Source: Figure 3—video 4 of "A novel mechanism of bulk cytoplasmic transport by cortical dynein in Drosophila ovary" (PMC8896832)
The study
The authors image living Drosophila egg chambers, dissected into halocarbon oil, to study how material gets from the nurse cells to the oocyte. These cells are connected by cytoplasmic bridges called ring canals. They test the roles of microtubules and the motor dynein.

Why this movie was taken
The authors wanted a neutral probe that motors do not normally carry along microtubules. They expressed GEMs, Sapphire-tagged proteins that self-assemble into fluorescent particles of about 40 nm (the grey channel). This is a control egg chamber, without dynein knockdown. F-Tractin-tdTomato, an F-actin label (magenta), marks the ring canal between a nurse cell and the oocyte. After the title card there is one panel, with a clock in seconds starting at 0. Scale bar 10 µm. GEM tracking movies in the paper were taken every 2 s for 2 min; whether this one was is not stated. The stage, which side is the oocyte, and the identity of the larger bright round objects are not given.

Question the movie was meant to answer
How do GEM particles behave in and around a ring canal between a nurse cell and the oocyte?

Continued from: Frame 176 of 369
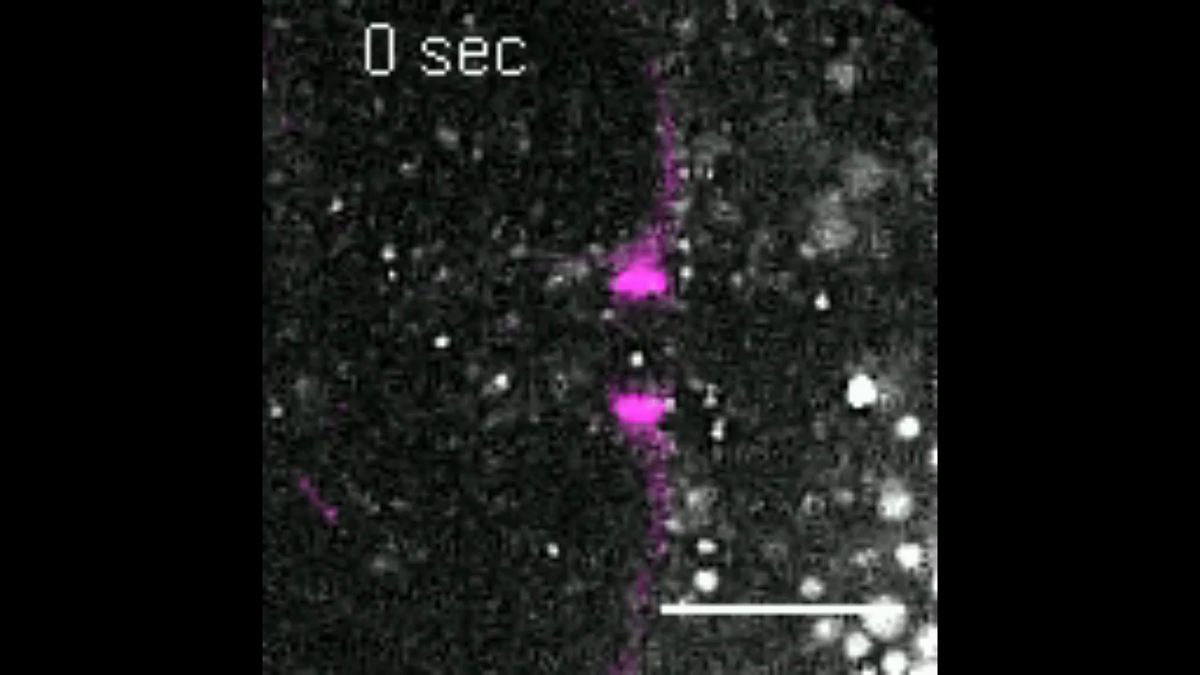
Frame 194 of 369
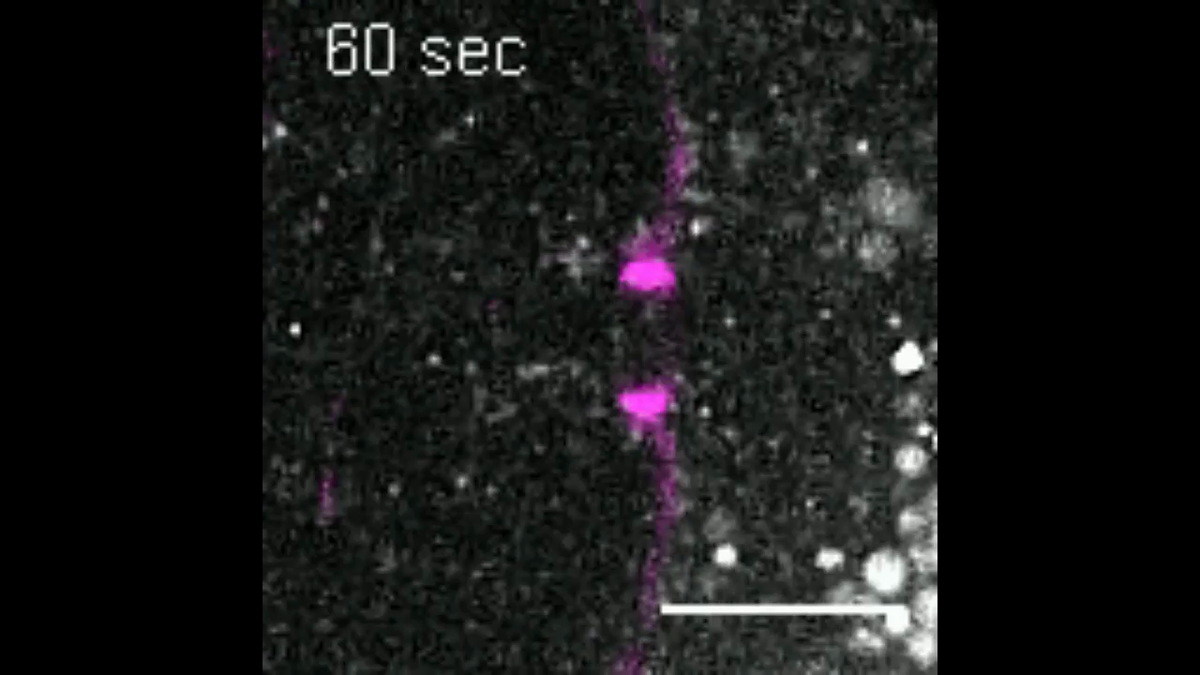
The replay of the first minute shows how inflow and the presumed oocyte's movements fit together. Cytoplasm drifts through the lumen toward the presumed oocyte at roughly 80 nm/s, and slows to about 20 nm/s just beyond the mouth. Farther in, large bodies move away from the canal at roughly 30–50 nm/s while also converging on its axis, faster than the cytoplasm just outside the mouth, so entering fluid alone may not drive them. The bright body facing the opening goes about 1.8 µm outward and 1.3 µm toward the axis, and a body near the boundary moves about 1 µm toward the canal, while the rim shifts less than 0.4 µm. A GEM-like punctum just off the axis travels outward in the same sense, about 3 µm.

The lumen punctum is about 0.3 µm closer to the presumed oocyte at 5 s. By 10 s one or two puncta lie about 0.9 µm past the canal centre, so it has probably moved on, although a free GEM could diffuse that far.

Some slow puncta barely move. One beside the rim in the presumed nurse cell stays within about half a micrometre for the whole minute. Such puncta are probably clustered or held in the cytoplasm, so they report its drift better than freely diffusing GEMs would.

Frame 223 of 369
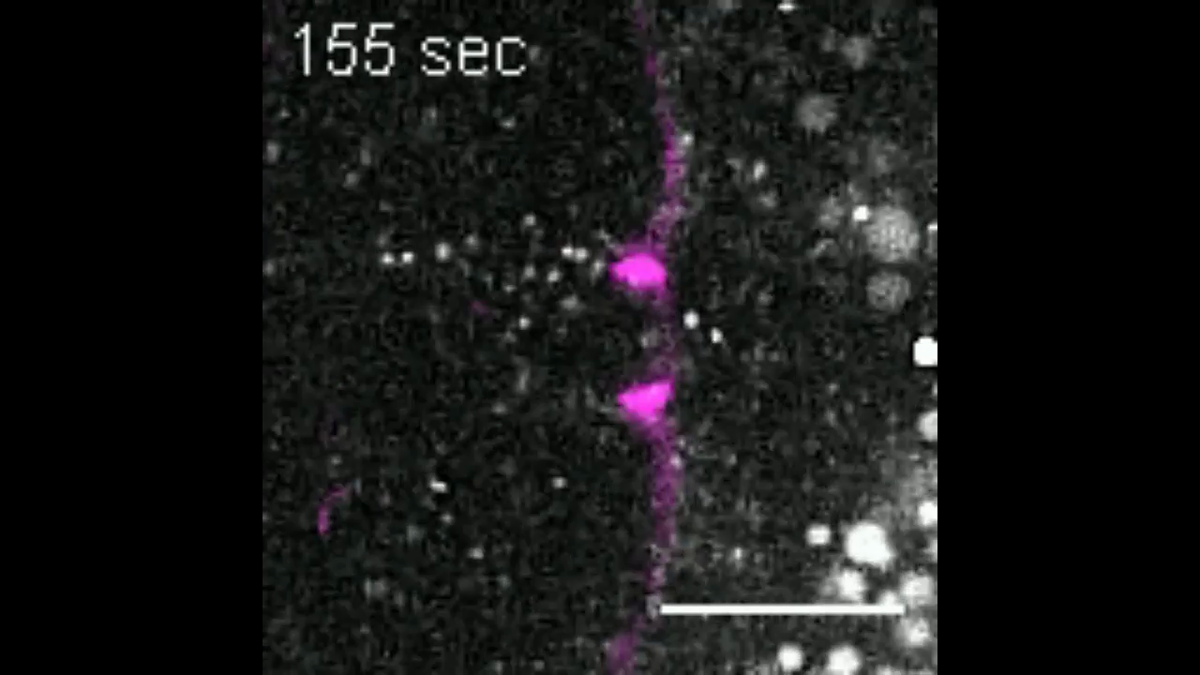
GEM-like particles are carried through the ring canal into the presumed oocyte, and the replay of 60–155 s gives strong evidence in two forms. A faint curved structure about 2 µm long moves along the axis from the presumed nurse cell to mid-lumen between 60 and 120 s, at about 80 nm/s. Then a bright punctum goes from the nurse-cell end of the lumen at 130 s to just beyond the rim at 140 s and rests there to 155 s. Its similar brightness at each 5 s step supports its identity. A free GEM could diffuse 2 µm in 10 s, but this one hardly wanders once across, so a push by cytoplasm fits better. A different, slightly dimmer punctum, a little over 1 µm short of the rim at 120 s, is still in the lumen at 140 s and then is lost. The steady advance along the axis therefore belongs to several particles moving unevenly.

In the presumed nurse cell, a loose row of puncta becomes clear by 140–155 s, leading toward one rim patch, but its members mostly stay where they are. They may be held on a structure, or have come into focus; one large body near the boundary of the other cell vanishes over the same period.

Bodies on the other flank drift over 1 µm toward the canal axis, while the rim barely moves. Dynein's role cannot be judged from this control.

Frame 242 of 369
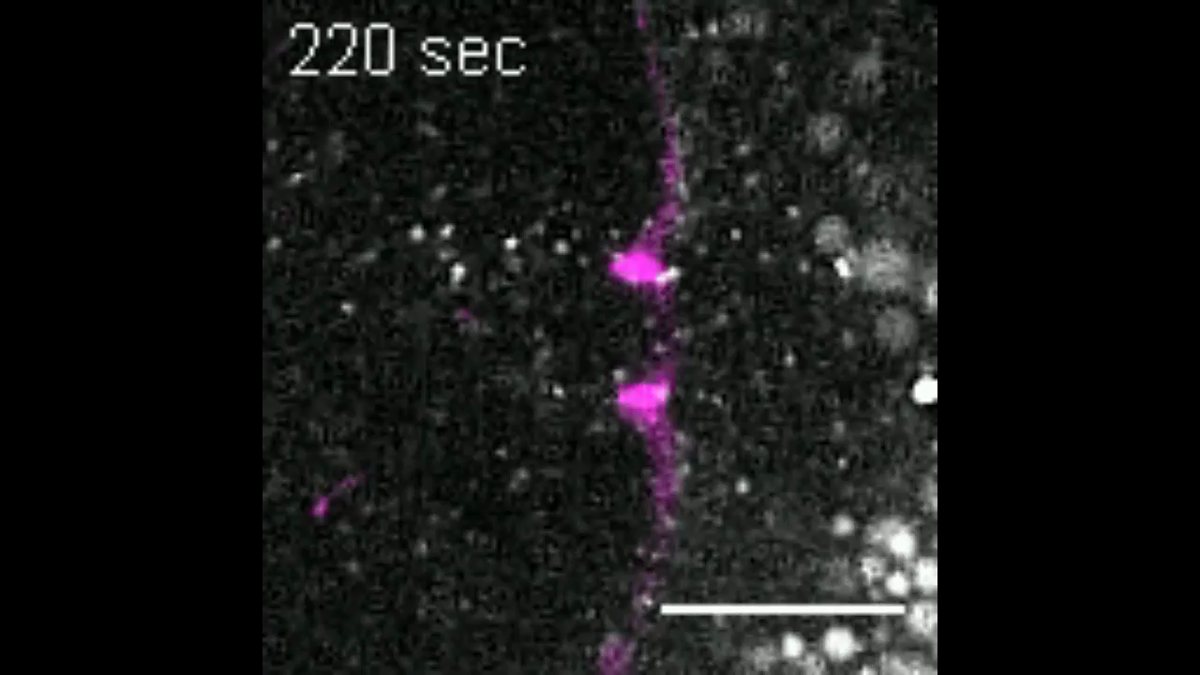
The ring canal stays open, but the GEM-like puncta pass it unevenly, and some are retained at its oocyte side. In this replay of 155–220 s, the brighter of the pair just beyond the mouth stays until 170 s and the other, on the axis, moves only a few tenths of a micrometre until about 190 s. Meanwhile the lumen drifts at about 30 nm/s, so these two are not being swept on with it and are probably held.

Another punctum lies against one rim patch from 165 s. It jitters there for 20–25 s, then appears at the patch's oocyte-side edge by 200 s, almost 2 µm from its first position, and remains there to 220 s. Its similar brightness supports one particle, although a second nearby punctum at 190–195 s leaves some doubt. A brief push followed by retention near rim actin would explain it.

In the presumed oocyte, large bodies on and beside the canal axis move 1–1.6 µm toward the cluster (roughly 20–25 nm/s), with a bright punctum accompanying them. In the presumed nurse cell, a small F-Tractin structure far from the opening shifts by about 0.5 µm, hardly at all along the canal axis. Unless it is anchored, this argues against fast flow there.

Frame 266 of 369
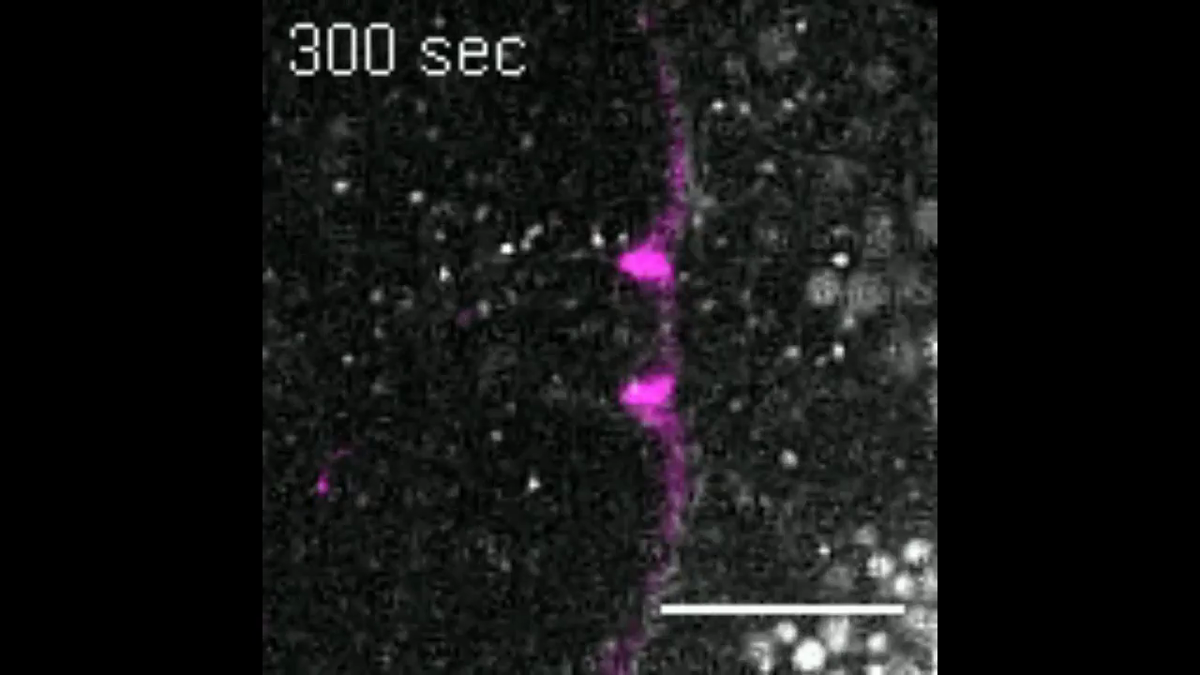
The GEM-like punctum retained at the rim is released into the presumed oocyte. It is at the rim edge at 220 s, about 0.6 µm farther in at 225 s and 1.4 µm farther in at 230 s, then stays near there for about 10 s. Two successive steps in one direction fit a push after the pause, although a free 40 nm particle could diffuse that far in 10 s. Around it the cytoplasm beyond the mouth drifts outward at 20–30 nm/s, about as fast as the drift in the lumen.

Farther in, transport is also slow. From 260 to 300 s a punctum near the canal axis drifts only about 0.9 µm (roughly 20 nm/s), similar to the nearby large bodies. Those bodies converge about 2 µm toward the axis, first moving outward and then back toward the boundary. This suggests the entering cytoplasm joins a slower circulation.

In the presumed nurse cell, the row toward the rim persists. Its leading punctum keeps its distance from the canal until about 275 s, then advances about 1.5 µm by 300 s, while one behind it moves slightly the other way. This is local, intermittent movement rather than a uniform stream.

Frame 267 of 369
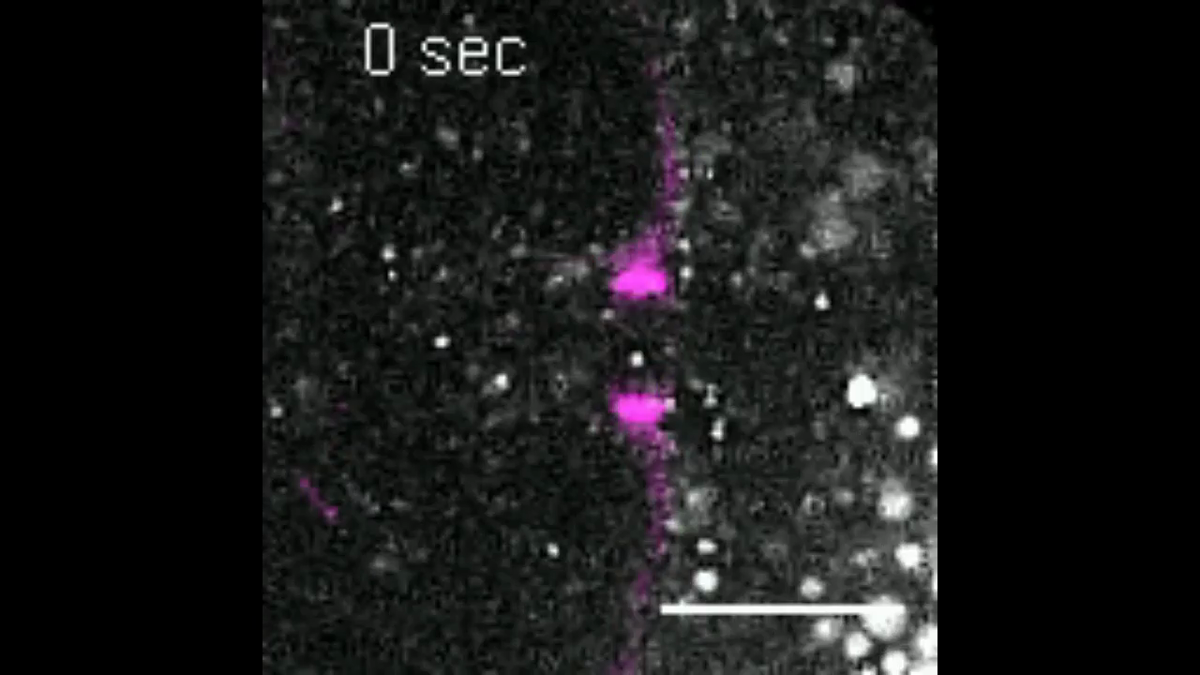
The egg chamber has done nothing new here: the clock returns from 300 s to 0 s, so a second replay begins, and the lumen punctum and bright large body are recorded again rather than newly arrived. Agreement between passes is not independent evidence of transport.

Comparing the two ends separates stable structures from moving cytoplasm. The ring canal opening is about 4 µm at both times, so the route into the presumed oocyte neither closes nor widens. By 300 s, cortical F-actin on one flank lies about 0.7 µm farther toward the presumed oocyte, roughly half of it shared with the rim. The membrane may bow slightly under flow or pressure, but the F-Tractin signal spanning the opening keeps a focal change possible.

The small F-Tractin structure in the presumed nurse cell changes orientation, and its centre has a net shift of about 0.7 µm, nearly all of it shared with the rim. Relative to the canal it has barely moved, so there is no sign of sustained fast flow toward the canal at its location, some 13 µm away.

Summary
Nurse cells supply the oocyte through ring canals. Here F-Tractin marks an F-actin rim around an opening of about 4 µm, far wider than a 40 nm GEM. The canal stayed open from 0 to 300 s, its rim shifting only about 0.7 µm. Cytoplasm in the lumen drifted toward the more crowded cell, probably the oocyte, throughout: at roughly 60–80 nm/s until 130 s and about 30 nm/s afterwards, slowing to 10–20 nm/s or slightly more just beyond the mouth. A faint structure about 2 µm long travelled from the presumed nurse cell to mid-lumen between 60 and 120 s. One bright punctum crossed from the lumen at 130 s to just beyond the rim at 140 s; another paused at the rim and entered by 230 s. Inside the presumed oocyte, large bodies moved away from the canal and toward its axis at 30–50 nm/s in the first minute, then drifted across the axis at about 20 nm/s, and some turned back. The later passes repeat the same 300 s and add no independent evidence.

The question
The movie largely answers this: GEM-like particles move through the canal toward the presumed oocyte, as the title says, in uneven steps on top of a slow shared drift. The drift has the same direction in the lumen and at its oocyte-side mouth in all parts of the recording, and disappears when the order of the images is shuffled. The clearest single crossing is from 130 to 155 s (frames 123 to 223), and the slow faint structure is hard to explain by diffusion. No sustained return traffic was seen, but images 5 s apart cannot exclude rapid diffusion both ways, and small focal shifts remain possible. The oocyte's identity is inferred from its crowded contents; in the paper's other GEM movie the labelled control oocyte is also the brighter cell. This control cannot test dynein's role.

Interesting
1. GEM-like puncta lingered at the oocyte side: one at the rim edge (200–220 s), another about 3 µm beyond the canal centre (130–190 s). Rim or cortical actin could briefly trap particles, or they could be clusters in slow cytoplasm. The pauses are clear, their cause is not. Faster imaging in three dimensions, with mild actin disruption, would test whether dwell times shorten.

2. Puncta in the presumed nurse cell formed a loose row leading to one rim patch (clear at 155 s, persisting at 300 s), but mostly stayed in place while cytoplasm nearer the axis moved into the canal. They may be held along a cytoskeletal track or lie beside the flow. The row and its slowness are fairly certain, its cause is not. Imaging GEMs with labelled microtubules, then depolymerising them, would separate these.

3. Large bodies in the presumed oocyte converged and turned back while the rim barely moved, and in the first minute moved faster than the cytoplasm just outside the mouth. Inflow could set up this circulation, or the oocyte's own streaming could drive it. Differential movement is well supported, its source is not. Blocking the canal, or inhibiting kinesin-1 and dynein separately, while mapping flow would help.

